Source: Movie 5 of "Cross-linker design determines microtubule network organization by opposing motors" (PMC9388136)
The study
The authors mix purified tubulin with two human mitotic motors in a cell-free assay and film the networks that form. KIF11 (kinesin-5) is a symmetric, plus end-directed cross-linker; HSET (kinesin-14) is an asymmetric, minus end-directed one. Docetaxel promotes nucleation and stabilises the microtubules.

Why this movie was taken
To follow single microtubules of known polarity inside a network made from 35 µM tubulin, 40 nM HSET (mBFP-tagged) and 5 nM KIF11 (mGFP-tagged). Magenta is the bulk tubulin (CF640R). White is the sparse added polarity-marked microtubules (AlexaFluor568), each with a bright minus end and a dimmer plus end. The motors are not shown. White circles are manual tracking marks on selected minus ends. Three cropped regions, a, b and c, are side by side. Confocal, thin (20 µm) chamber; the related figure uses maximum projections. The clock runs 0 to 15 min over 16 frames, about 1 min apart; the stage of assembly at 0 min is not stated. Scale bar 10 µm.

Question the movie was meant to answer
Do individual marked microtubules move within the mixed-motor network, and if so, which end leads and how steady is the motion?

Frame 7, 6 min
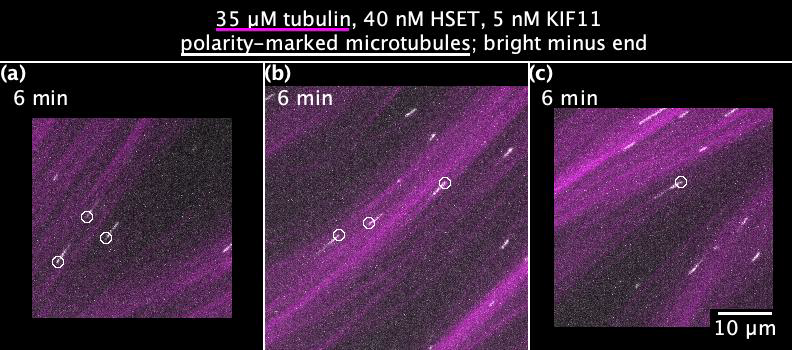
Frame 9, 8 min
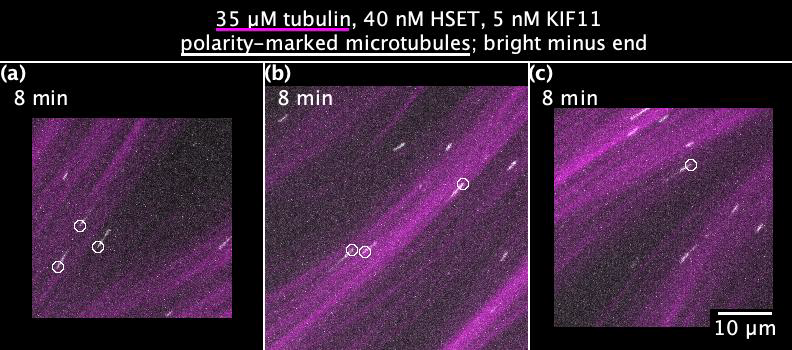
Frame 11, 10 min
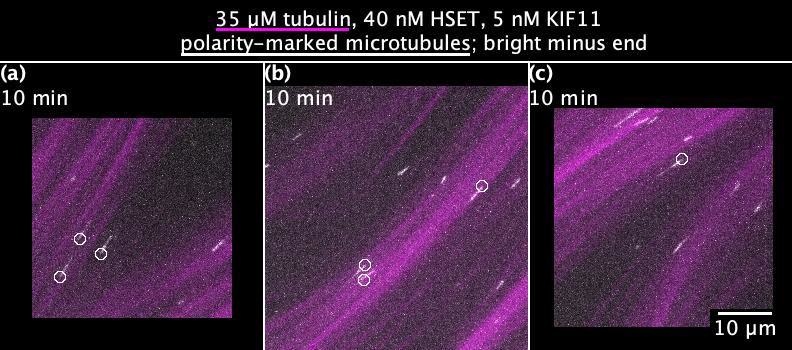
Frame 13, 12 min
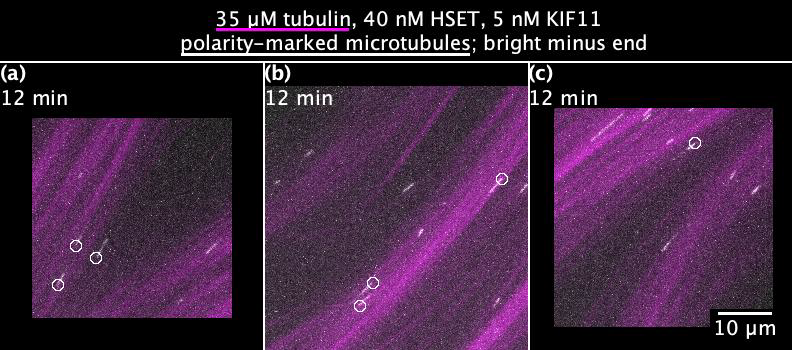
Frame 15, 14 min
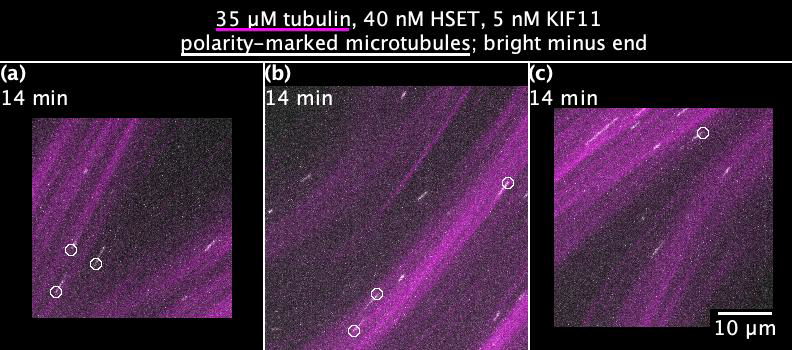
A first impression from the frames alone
An untracked microtubule runs at over 100 nm/s for one minute, after what looks like a reversal. Seen: from about 8 min this filament moves along the bundle in the same direction as the middle tracked filament. It covers roughly 25 µm by 15 min. About 7 µm of that falls between 11 and 12 min (near 115-120 nm/s), well above the steps of the tracked filaments. If the identity link across 2-6 min is right, it first ran about 7 µm the opposite way. It then moved mostly sideways until about 8 min. Known: the notes cite about 27 nm/s for isolated KIF11-driven pairs. Inference: such a burst could come from a filament riding on partners that are themselves sliding. It could also be an HSET-driven run or release of stored strain. Its polarity is unreadable here, so the motor cannot be assigned. It was not tracked, so the tracked set may miss the fastest movers.

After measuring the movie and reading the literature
One microtubule reverses, then slides unusually fast
In a bundle driven by two opposing motors, one short microtubule that the authors did not circle slid about 9 µm one way, stalled for about four minutes, and then slid about 27 µm the other way at up to 116 nm/s without turning round; which motor drove it is not established.

What cannot be said comes first: the motor behind this run is not identified. A polarity control on circled seeds failed (32 of 65 readings right). A replacement did well (58 of 61) but is biased in its own favour. Motors are not shown, and no other experimental movie carries seeds.

What is seen concerns one filament of 31 linked tracks. Bundles here contain KIF11, which should push a microtubule minus end first, and HSET, which should push it plus end first. One short, uncircled seed in region b appears in all 16 frames. Nothing else could have been mistaken for it at the critical step. It runs up-right at 55 then 86 nm/s from 2 to 4 min, hardly moves along the bundle until 8 min, then runs down-left for 7 min, covering 27 µm. The peak, between 11 and 12 min, is 116 nm/s along the bundle, or 111 nm/s after subtracting its neighbours' drift. The four fastest of 296 steps are all its own. So the first reader's speed and reversal are right, although the burst is the top of a longer run.

One end is brighter, on the same side before and after the reversal (13 of 14 frames), and background strips show no such difference. The seed therefore reversed without turning round. If bright means minus, the long run was plus end first, as HSET would drive it. But four of five uncircled seeds with a clear asymmetry moved dim end first, at odds with the paper's majority, so this reading may be wrong.

Speed does not settle it. The paper quotes about 30 nm/s for KIF11 and 80 nm/s for HSET. The first leg beats KIF11 and the peak beats HSET, which suggests that moving partners add something. Bulk texture did not jump at 11-12 min beside the seed, but flow inside the bundle at 12-13 min is not excluded.

The authors report that some seeds are saltatory and infer a tug of war, with another seed as the example. This one appears unmarked in Fig. 4D. Reversals also occur in bundles with kinesin-14 alone, so opposing motors are not strictly required. The finding is an extreme single case of a reported behaviour: its speed, run length and reversal without flipping are new, its cause is untested. The raw seed channel, without circles or compression, and speeds for all seeds would be the next step.

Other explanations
1. Riding on partners that themselves slide (adding speeds in a stacked antiparallel bundle), about 35%. For: both legs exceed a single KIF11 pair, and seeds do move in opposite directions in this bundle. At 12-13 min the best bulk match in the bundle interior was -59 nm/s (NCC 0.97), and at the filament's own -83 nm/s it was also 0.97, so interior flow with the filament is not excluded. Against: at 11-12 min the best bulk match was only -22 nm/s beside the seed and inside the bundle, and the right-hand circled filament moved about 34 nm/s the opposite way. Limit: axial discrimination inside the bundle is poor (0.94-0.96 at all shifts), and the positive control used copied texture.

2. Release of stored strain, or partial detachment and drift, about 8%. For: the fastest step comes as the seed joins the dense bundle edge. Against: seven minutes of one-directional motion along the bundle.

3. Two filaments linked as one, about 2%. Against: a check.

4. Missed frames, stage jump or display artefact, under 2%. Against: neighbours move normally in that interval and Methods give 1 min steps.

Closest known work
Nearest: PMC9388136 (source, opened): same assay, reports saltatory seeds in a tug of war. Left as new: one example's speed (116 nm/s), run length (27 µm) and reversal without flipping.

PMC11268426 (opened): tracer microtubules in kinesin-14-only bundles move persistently both ways, or change speed and direction often; splitting about 45 nm/s. Same: single-filament reversals in extensile bundles. Differs: one motor, no polarity marks, slower. It shows that reversals need no opposing motor, which weakens the tug-of-war inference.

PMC5992172 (passages): Ncd slides at 60 to 270 nm/s depending on tail anchorage. Differs: fly motor, isolated pairs.

PMC6037785 (passages): HSET carries tubulin at 8.9 µm/min (about 148 nm/s). Differs: no KIF11, no marked seeds in a network.

PMC6198040 (passages): single-motor networks and simulations with 30 nm/s motors; no such run in those passages.

Hentrich and Surrey 2010 was seen only as a citation, not opened.

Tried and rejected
- First polarity measure: weak, 0.070±0.021, 12 of 15 frames; drawn circles spoil its controls.
- Skewness: spoiled by circles and neighbours; for this filament the sign held in 11 of 15 frames.
- Polarity control inside circle versus tail: chance level, 32 of 65.
- Replacement control: 58 of 61, but biased in its favour and made after the first failed.
- The half-comparison was also run on one circled seed in region a (start 139,155), where the circle contaminates the profile; its bright side came out opposite to the circled minus end, so it was not counted.
- Bulk texture correlation: good for sideways drift, poor along the dense bundle.
- Tracks of the two circled filaments that cross in b may swap at 8-12 min; their late speeds were not relied on.
- Identity swap at 11-12 min: rejected.
- My earlier claim that HSET probably drove the long run was withdrawn to about 30% after checks.

